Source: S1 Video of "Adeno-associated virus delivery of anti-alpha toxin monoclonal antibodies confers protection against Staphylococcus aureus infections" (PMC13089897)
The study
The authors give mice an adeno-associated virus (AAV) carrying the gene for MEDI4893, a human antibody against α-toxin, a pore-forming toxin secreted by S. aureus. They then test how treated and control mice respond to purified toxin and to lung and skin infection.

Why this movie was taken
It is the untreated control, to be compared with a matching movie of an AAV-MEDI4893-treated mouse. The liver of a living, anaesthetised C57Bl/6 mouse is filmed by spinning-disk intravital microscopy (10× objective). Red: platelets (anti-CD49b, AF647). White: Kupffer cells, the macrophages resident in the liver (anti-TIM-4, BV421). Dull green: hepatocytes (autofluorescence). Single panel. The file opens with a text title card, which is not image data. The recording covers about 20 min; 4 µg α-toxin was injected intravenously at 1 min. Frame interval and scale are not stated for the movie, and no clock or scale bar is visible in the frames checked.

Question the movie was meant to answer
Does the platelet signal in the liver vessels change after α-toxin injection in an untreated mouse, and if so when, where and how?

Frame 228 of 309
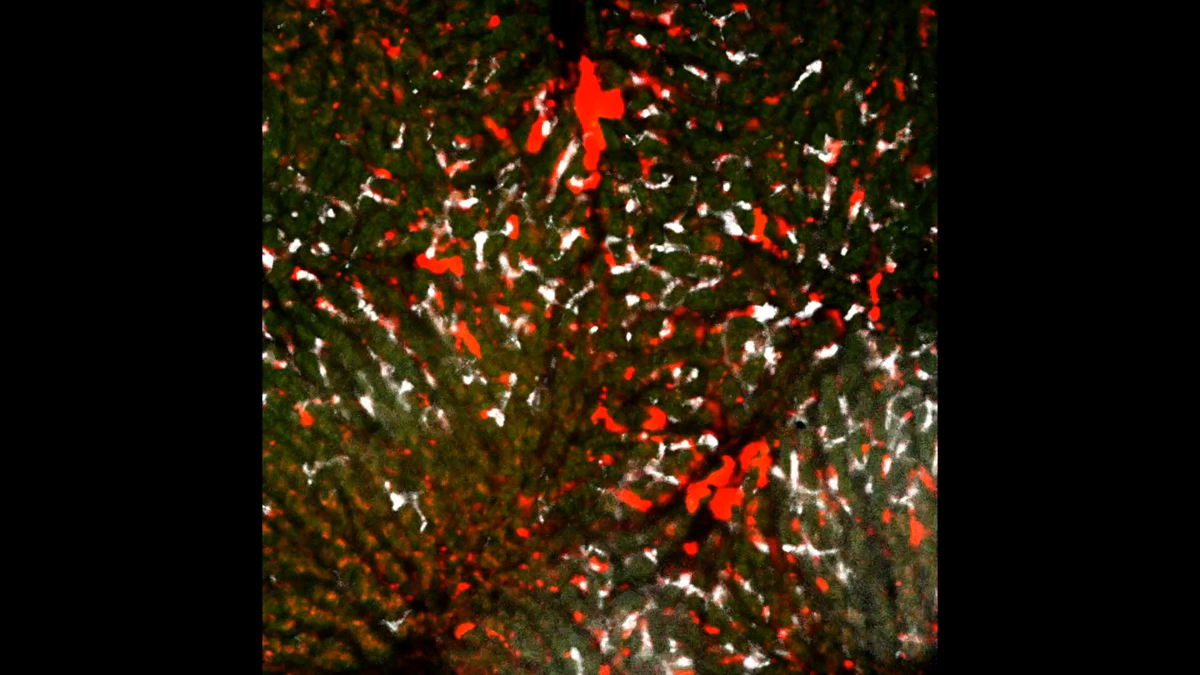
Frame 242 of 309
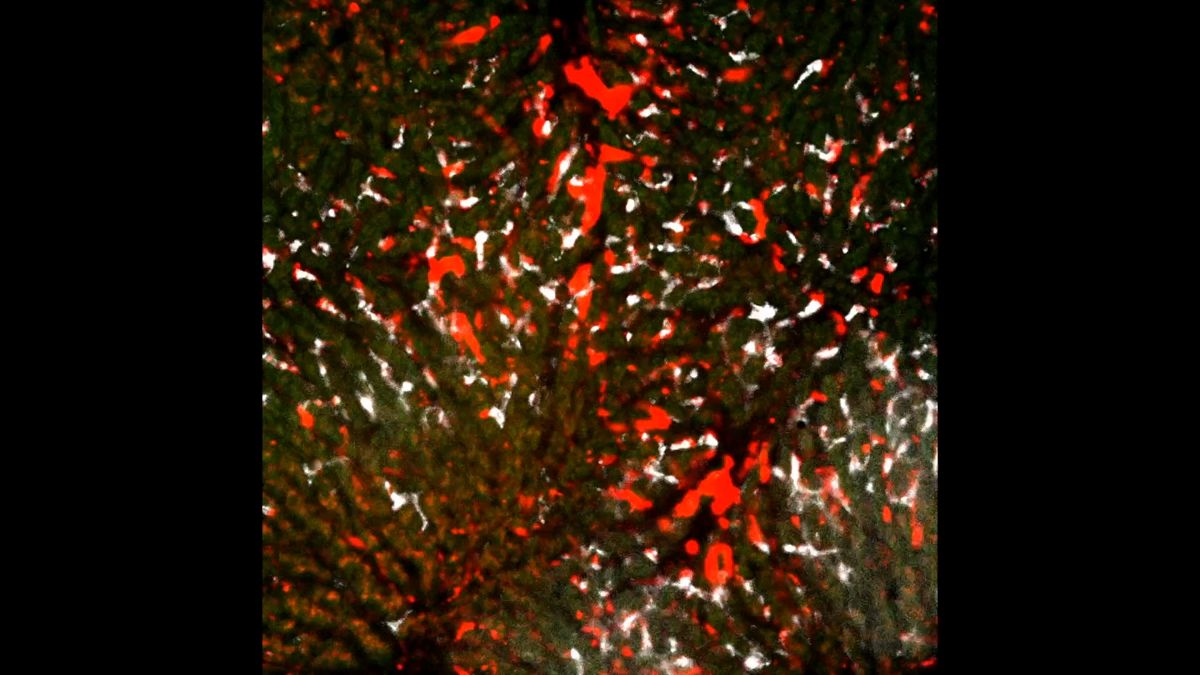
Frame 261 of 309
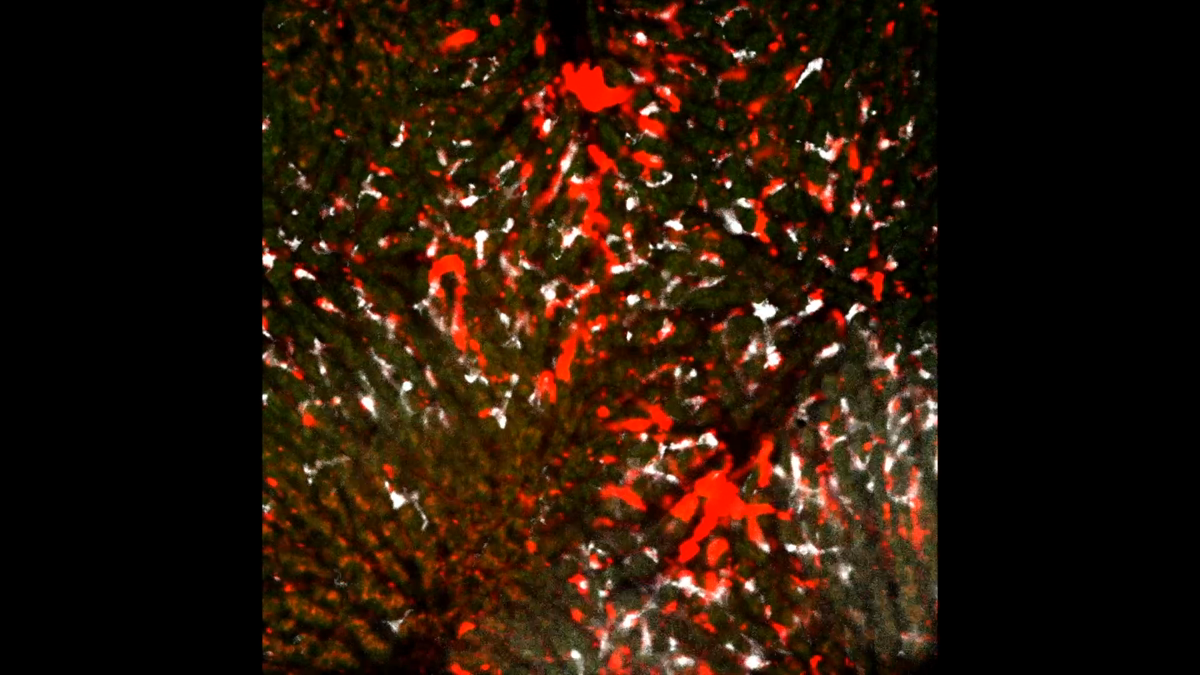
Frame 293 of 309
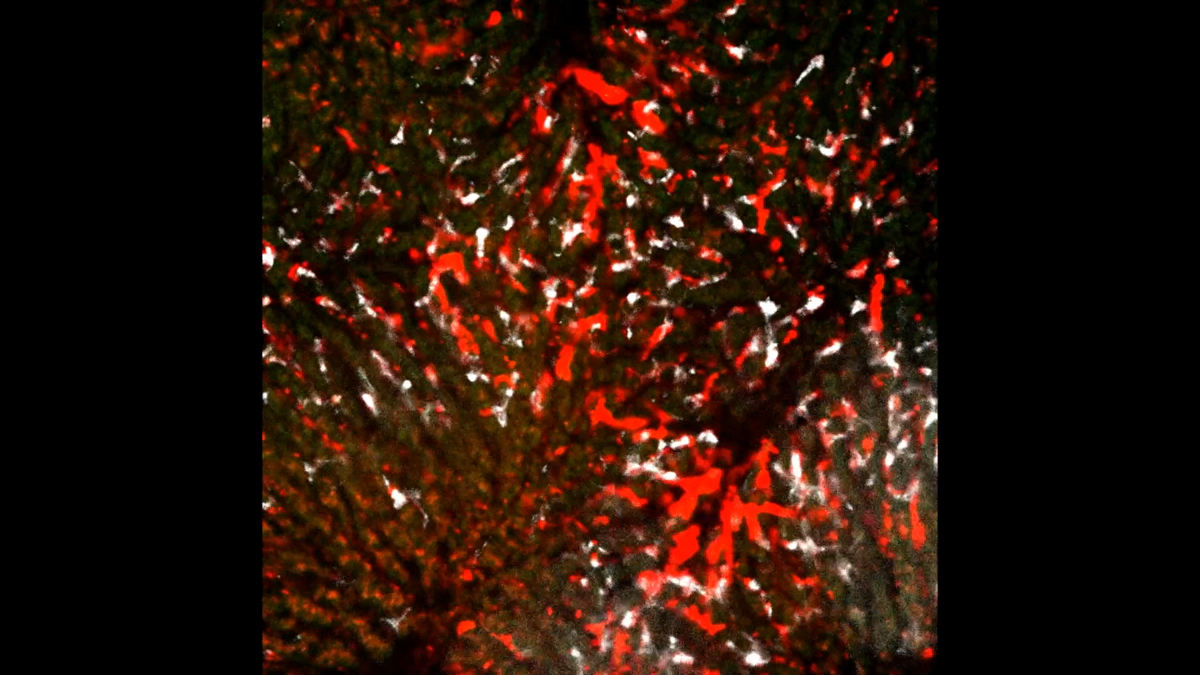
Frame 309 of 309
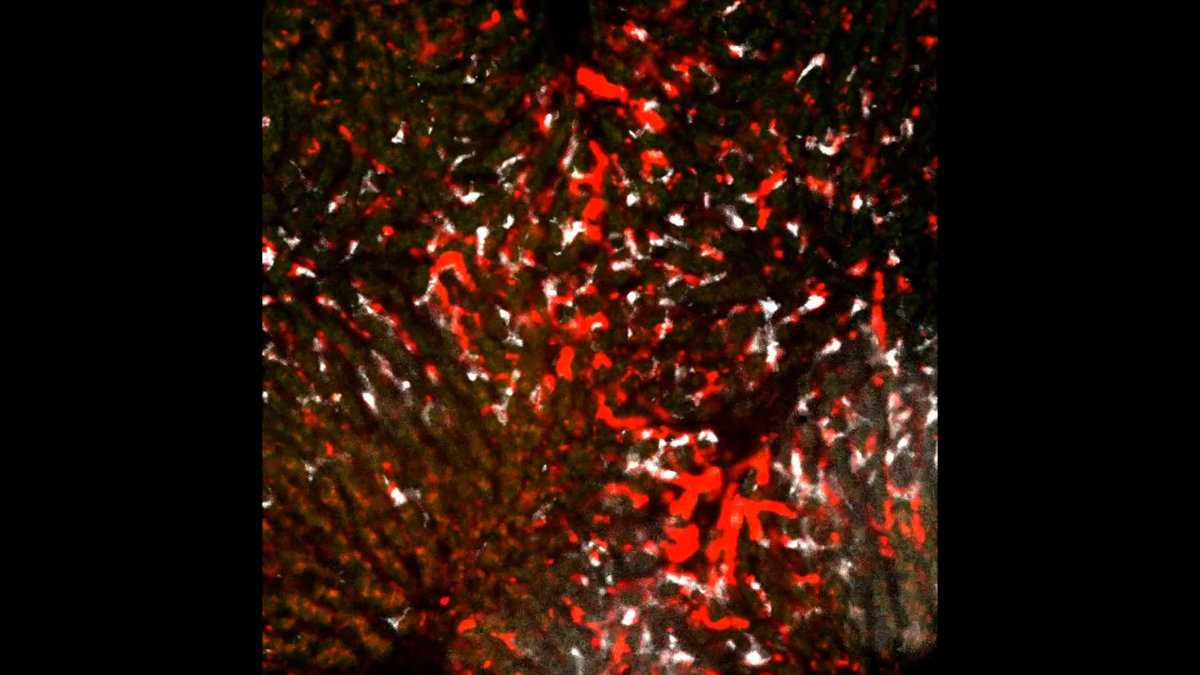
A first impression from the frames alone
Aggregates behave like soft, cohesive material: they fuse, stretch, neck, split and rejoin. Seen: separate clumps fuse by frame 228. The first-vein mass stretches and separates near 233, a ring-shaped or looped piece forms near 242–247 and then breaks, and later pieces part and touch again. Inference: bonds between platelets and to the wall are weak and reversible, with little stabilising fibrin at this stage. This would shift obstruction from wide vessels to finer ones by repeated embolisation. Published work links α-toxin–ADAM10 to platelet GPVI loss, which could reduce firm adhesion, but neither is labelled here.

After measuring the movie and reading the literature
Toxin-induced platelet clumps join, stretch and part
In one untreated mouse liver after Staphylococcus α-toxin, large platelet clumps in the wider vessels change shape, join and part over minutes, but few of the parted pieces travel far and the cause is untested.

After α-toxin, large platelet masses fill parts of two wide vessels in this untreated mouse liver. The first reader called them soft and cohesive, fusing, stretching, splitting and rejoining, and proposed weak bonds, little fibrin and repeated embolisation into finer vessels. The shape changes are there. The wider story is mostly untested, and some of it came out against.

The clearest event is in the lower vessel: a limb lengthens over about seven frames, thins, releases a 703-pixel piece at frame 235, and the piece moves 22 pixels and takes a horseshoe, then ring, shape. A horseshoe returns at the same place at 298-302, so the ring probably follows a vessel fork or post. In the upper vessel, clumps join at 228, part at 233, touch at 237 and part at 238. Surrounding Kupffer cells stay put (95-98% overlap over five frames).

The counts narrow the claim. A strict test found 9 splits and 8 merges, changing with threshold. Following the 9 splits, 2 smaller pieces moved more than 10 pixels, 6 moved 5 or less, and 3 rejoined within seven frames. Area was conserved within 10% in 5 of 9 splits, but also in 79% of 677 steps without a split, so that measure cannot exclude focus change. The gap reached background red in 3 of 9, stayed brighter in 5 and was unmeasurable in one. At 293, 28% of the area vanished.

Reshaping appears to slow: the size-matched area vacated in five frames falls from 0.27 to 0.10, p=0.046, in this movie, without significance in S3. Jamming, fading flow and stabilisation all fit. The other untreated movie has similar but fewer convincing events; the treated one has no large aggregates to test.

My best account, about 55%, is that incompletely anchored masses are reshaped by flow and accretion, occasionally releasing a piece. Focus or thickness change in a continuous mass is the main rival, about 25%. No flow, fibrin, adhesion or volume data exist here, so bond strength, GPVI loss and vessel type remain unknown.

The paper reports and plots aggregation (Fig 2C-H), shows an unremarked horseshoe aggregate (Fig 2I), and gives blood counts in S2 Fig; I found no account of reshaping. Embolus shedding from unstable thrombi is known, as are ADAM10-dependent liver aggregates. What is left as new is one movie's description of a known kind of behaviour in this setting.

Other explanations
1. Thickness or focus changes within a continuous mass look like parting and rejoining: about 25% as the main cause. For: single plane, 5 of 9 gaps above background, 3 of 9 rejoin, 28% of area lost at 293, ordinary area ratios. Against: progressive necking and travel at 235; background-dark gaps at 228, 233 and 266; still tissue.

2. Platelets adding and leaving locally, without bulk deformation: about 15% as the main cause. For: red area rises from 19,515 px (225) to 36,183 px (305); most pieces do not travel. Against: the stretched limb and its released piece keep their identity.

3. Threshold or saturation: about 3% as the main cause; it certainly changes counts. Against: named events are visible unsegmented.

4. Vessel constriction or tissue movement: about 2%. Against: Kupffer positions stable.

Mechanism, separate from the above: ordinary young, fibrin-poor platelet material or a specific ADAM10-GPVI effect are both compatible and untested here.

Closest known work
Nearest opened: PMC2853564: mouse carotid thrombi shed emboli in vivo, 4-5 fold more under P2Y12 blockade. Same: unstable platelet masses release pieces. Differs: arterial plaque injury, drug, no toxin or liver.

PMC10688991 (opened): liver platelet aggregates in S. aureus sepsis by two-photon, dependent on endothelial and platelet ADAM10; ADAM10 cleavage of GPVI summarised. Same organ and toxin pathway; differs: aggregate burden hours after infection, no joining or splitting in the passages read.

PMC6763557 (review, opened): transient rolling aggregates at extreme shear. Differs: high shear, VWF.

PMC7224566 (abstract only): model of thrombus deformation and embolus release.

PMC13089897 (source, opened): same movie, aggregation only.

Left as new: a minute-scale description of joining, stretching and occasional release in α-toxin liver aggregates, in one movie. Source reference 17, the group's earlier α-toxin platelet study, was not found and may already show it.

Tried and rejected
Repeated embolisation into finer vessels: rejected as a general claim (2 of 9). Area conservation as evidence against focus change: rejected, because unsplit clumps show the same. Loose overlap tracker (115 splits, 114 merges): rejected as flicker; replaced by the sustained-state test. Overlap persistence without size control: replaced by a size-matched measure; slowing significant only at p=0.046 in S1 and not in S3. Ring as a loop that breaks: not verified. S2 jumps at 219-220 are frame-level changes. The second check found that the 237 piece has no proved parent. No physical speed given, because the scale is unstated.

